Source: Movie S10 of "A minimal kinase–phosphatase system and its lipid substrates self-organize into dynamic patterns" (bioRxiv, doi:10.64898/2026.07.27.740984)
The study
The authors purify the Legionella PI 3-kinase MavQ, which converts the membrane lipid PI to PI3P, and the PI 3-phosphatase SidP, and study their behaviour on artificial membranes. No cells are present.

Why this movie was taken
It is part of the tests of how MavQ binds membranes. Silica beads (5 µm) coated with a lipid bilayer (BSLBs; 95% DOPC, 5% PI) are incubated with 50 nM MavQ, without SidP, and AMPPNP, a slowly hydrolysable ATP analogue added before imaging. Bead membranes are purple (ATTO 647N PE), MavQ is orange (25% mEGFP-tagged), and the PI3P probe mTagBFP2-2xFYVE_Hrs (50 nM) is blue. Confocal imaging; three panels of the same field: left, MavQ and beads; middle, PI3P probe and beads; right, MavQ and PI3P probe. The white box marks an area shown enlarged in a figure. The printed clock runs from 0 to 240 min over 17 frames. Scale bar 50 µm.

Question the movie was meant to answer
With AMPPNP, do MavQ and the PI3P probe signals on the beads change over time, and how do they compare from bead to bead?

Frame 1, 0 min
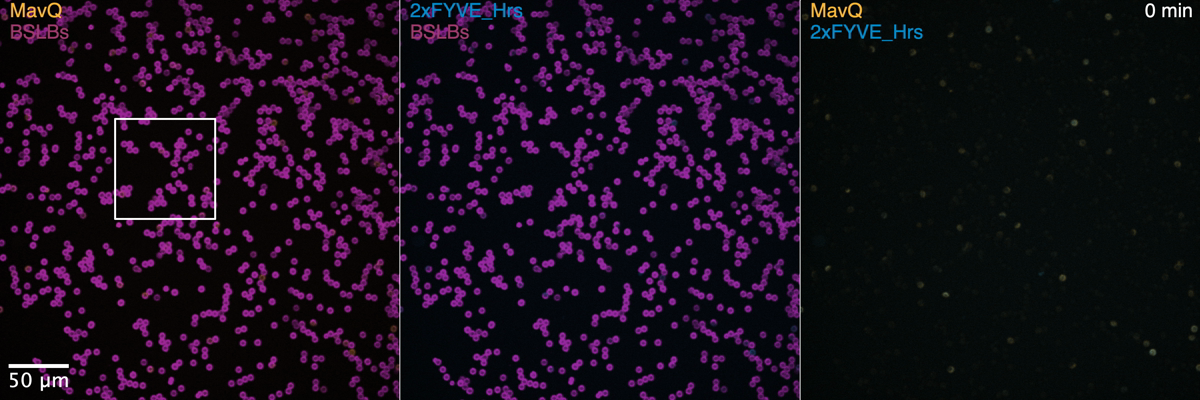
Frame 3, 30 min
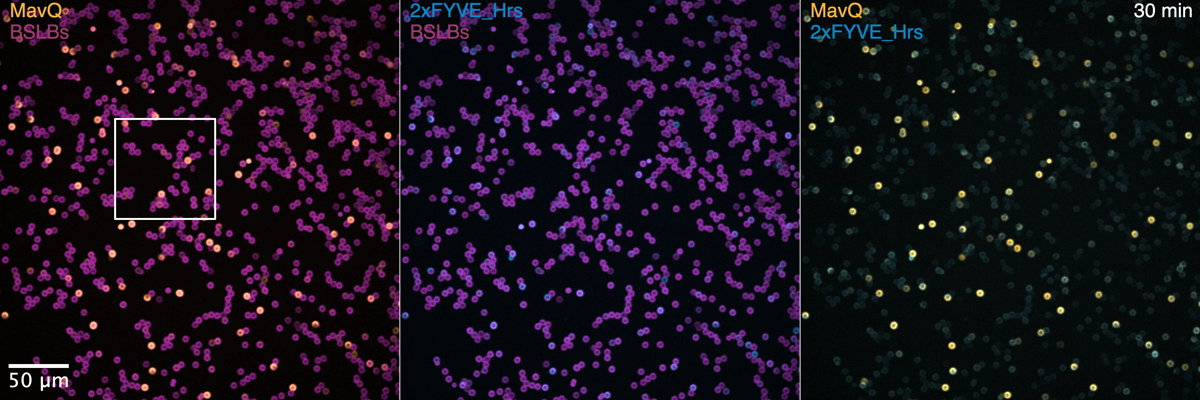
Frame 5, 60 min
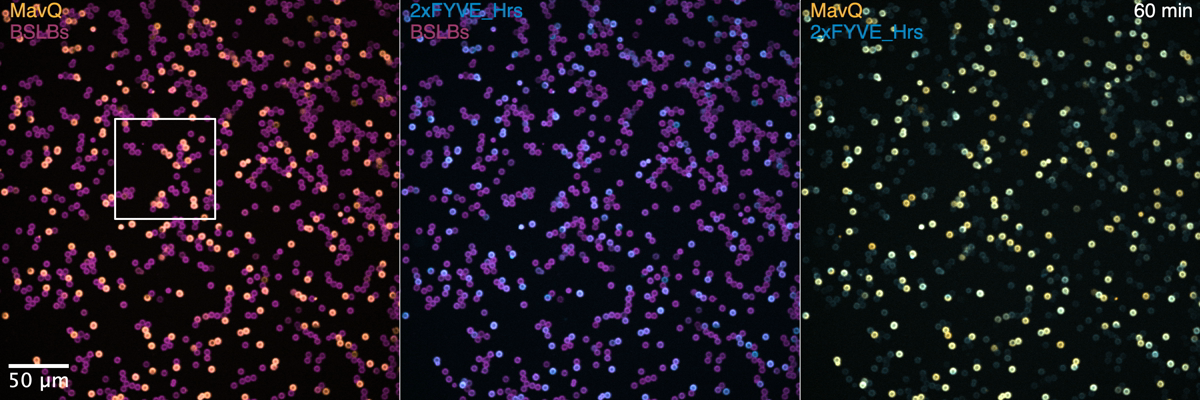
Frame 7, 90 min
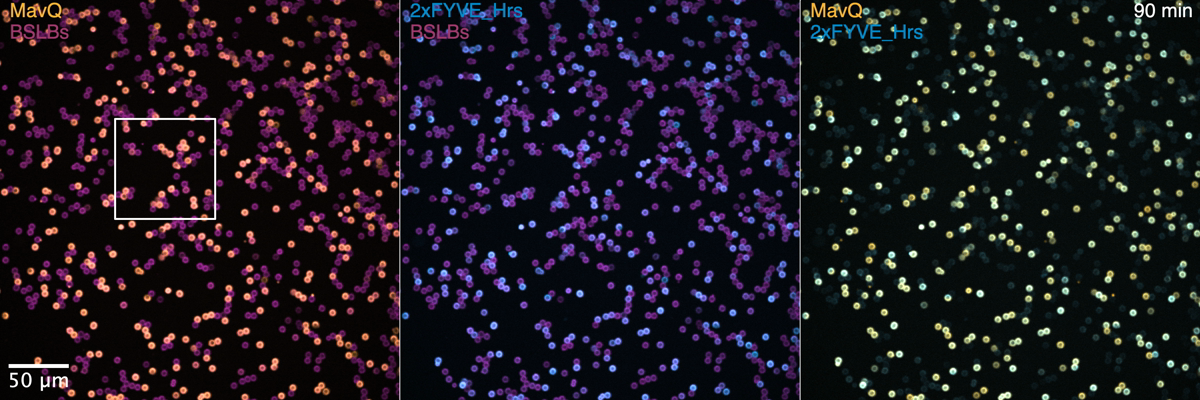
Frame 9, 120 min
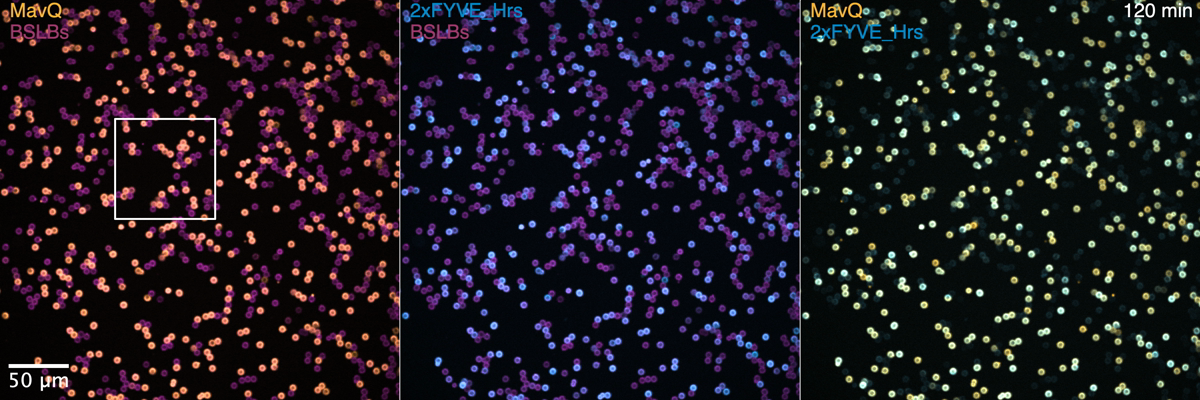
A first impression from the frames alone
Beads switch to a dense MavQ coat one by one and almost all-or-none, after delays from under 30 min to 4 h. Frames: a few weak MavQ rings at 0 min, dozens of dense rings at 30 min, a large wave by 45 min, then new single-bead conversions in every interval to 240 min, with dark and coated beads side by side. Most beads fill within one or two 15 min steps however long they waited, and coats are not visibly lost. Established: AMPPNP should slow phosphate transfer strongly. Inference: slow catalysis exposes a rare bead-specific start followed by self-reinforcing MavQ binding. Fixed differences in bilayer quality or PI content could also spread the delays.

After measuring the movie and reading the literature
Beads gain a kinase coat one by one
With a slow ATP substitute, lipid-coated beads switch one at a time from nearly bare to densely coated with the kinase MavQ, as the paper already reports; in this one movie the order follows how much MavQ each bead held at the start, and nearly all isolated beads show faint MavQ and PI3P-probe signals before the dense coat.

What could not be tested comes first. There is one AMPPNP movie, so nothing here is replicated, and no available movie separates PI3P supply from MavQ assembly.

MavQ makes PI3P and binds PI3P membranes cooperatively. With ATP, 495 beads coat together in one broad peak. With AMPPNP they do not: of 534 beads, 10% were densely coated at 30 min, 51% at 120 min and 70% at 240 min, with under 5% at intermediate brightness in any frame. Among isolated beads, 151 of 152 rose in one or two 15 min steps. Six of 387 tracks went dark, all because the bead moved or left; no coat was lost. AMPPCP beads did not switch. The first reader's observation is correct.

It is also the paper's own. The text and S10 legend say all-or-none, Fig. 2D shows it, and the authors propose that rare first PI3P molecules nucleate recruitment. Stochastic, feedback-driven lipid kinase behaviour in small membrane corrals was reported earlier.

Two measurements qualify the explanation. First, order is not purely random. Bilayer brightness does not predict it, but MavQ at 0 min does: rho -0.63 overall, -0.83 in 159 isolated in-focus beads. This may be sticking at bilayer defects, which the authors note for AMPPCP, or early specific binding. The prediction weakens to -0.23 among beads still uncoated at 120 min, and 25 matched beads still spread from 45 min to beyond 240 min. Chance probably contributes, but measurement noise prevents proof.

Second, probe signal is on 199 of 209 isolated beads at 15 min, including 41 of 45 that never coat, against 28 of 209 at 0 min. It is absent with AMPPCP. It is unlikely to be glow: 17 of 18 never-coating beads far from any coated bead still show it at 60 min. So the probe signal, at low level, is not all-or-none. Against a stronger reading, weak MavQ is present as well, and is detected before the probe: 166 of 209 beads at 0 min. Beads with more probe also convert sooner, so PI3P amount may still matter, and trace ATP could supply the early PI3P.

Seen: a faint low state and a dense coated state, with few beads between. Inferred: the bottleneck is MavQ reaching a self-sustaining density. Limits are compressed colour composites, approximate unmixing, unknown display scaling between movies and 15 min sampling. The switch itself is already reported; the modest interest lies in the low state and the bead-specific bias.

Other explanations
1. Authors' reading: rare first PI3P molecules per bead are the stochastic step. FOR: slow analogue; no binding with AMPPCP. AGAINST: probe on 199 of 209 isolated beads by 15 min. But conversion within 30 min does rise with probe level (3% to 50%), so amount of PI3P may still matter. About 25%.
2. Fixed bead differences (bilayer defects, bare silica, PI content) set much of the order. FOR: 0-min MavQ comes before probe in most beads and predicts order; the S9 legend notes sticking at defects; bead MavQ in S9 is persistent (rho 0.84). AGAINST: bilayer label does not predict; 0-min MavQ no more off-centre than bilayer (0.67 vs 0.60 px), though resolution is poor; matched beads still spread. Major contributor 60%; whole account 20%.
3. Very early PI3P-dependent binding on fast beads explains the 0-min MavQ. FOR: 18 of 69 early switchers already have probe at 0 min, 1 of 45 never-coaters. AGAINST: 48 of those 69 have MavQ only, though the probe may be less sensitive. About 30%.
4. Trace ATP in AMPPNP gives a brief early PI3P burst. FOR: probe mostly appears by 15-30 min, then rises little. Not tested; about 25%.
5. Focus, drift, bleaching, saturation. AGAINST: stable field, in-focus subset gives a stronger result. Under 3%.
6. Spread between touching beads: 192 pairs, 6.18 vs 6.51 +/- 0.34 frames when shuffled, p 0.16. Under 10%.
7. Early probe signal is crosstalk or glow. AGAINST: nearly absent at 0 min, visible rings, still on 17 of 18 never-coaters at 60 min with no coated bead within 16 px; absent in S9 despite higher displayed background (53 vs 12). About 7%.

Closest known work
Nearest: the source preprint itself (PMC13483921; opened by DOI). Same observation and broad explanation. Left as new: per-bead statistics, prediction of order by 0-min MavQ, weak signals before the coat.
PMC8617498 (Lee et al. 2021; passages opened): lipid kinase PIP5K and other enzymes with product feedback show stochastic, size-dependent kinetics in micrometre membrane corrals; PIP5K:OCRL gives corral-by-corral bistability. Same: separate small membranes and feedback. Differs: flat corrals, opposing phosphatase for bistability, PI(4,5)P2, ordinary ATP-driven kinase.
PMC9470164 (PIP5K dimerisation; passages opened): cooperative product binding, density-dependent activation; no bead-by-bead switching in passages read.
PMC7279886 (Rab5 on beads; passages opened): feedback domains on membrane-coated beads within minutes; not delayed whole-bead switching.
The 2019 PIP5K-phosphatase geometry-sensing paper was seen only as a citation.

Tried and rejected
My first wording, PI3P probe on beads without MavQ: rejected, weak MavQ is there too and is detectable earlier. My first wording, flat probe on dark beads: narrowed. In changing sets of never-coaters away from coated beads the median goes 6.7 (15 min), 9.4, 10.0, 11.7 (60 min), 11.9 (90), 13.8 (120; n=7); only 4 could be followed cleanly to 180 min. Fall of probe on dark beads: detected fraction falls to 35% of 43 at 240 min with a mean background ring, but glow from coated neighbours confounds it; not claimed either way. Six apparent coat losses: beads moved or left. Bilayer label, position in field and touching neighbours as predictors: no clear effect. Off-centre 0-min MavQ as a defect sign: unresolved.

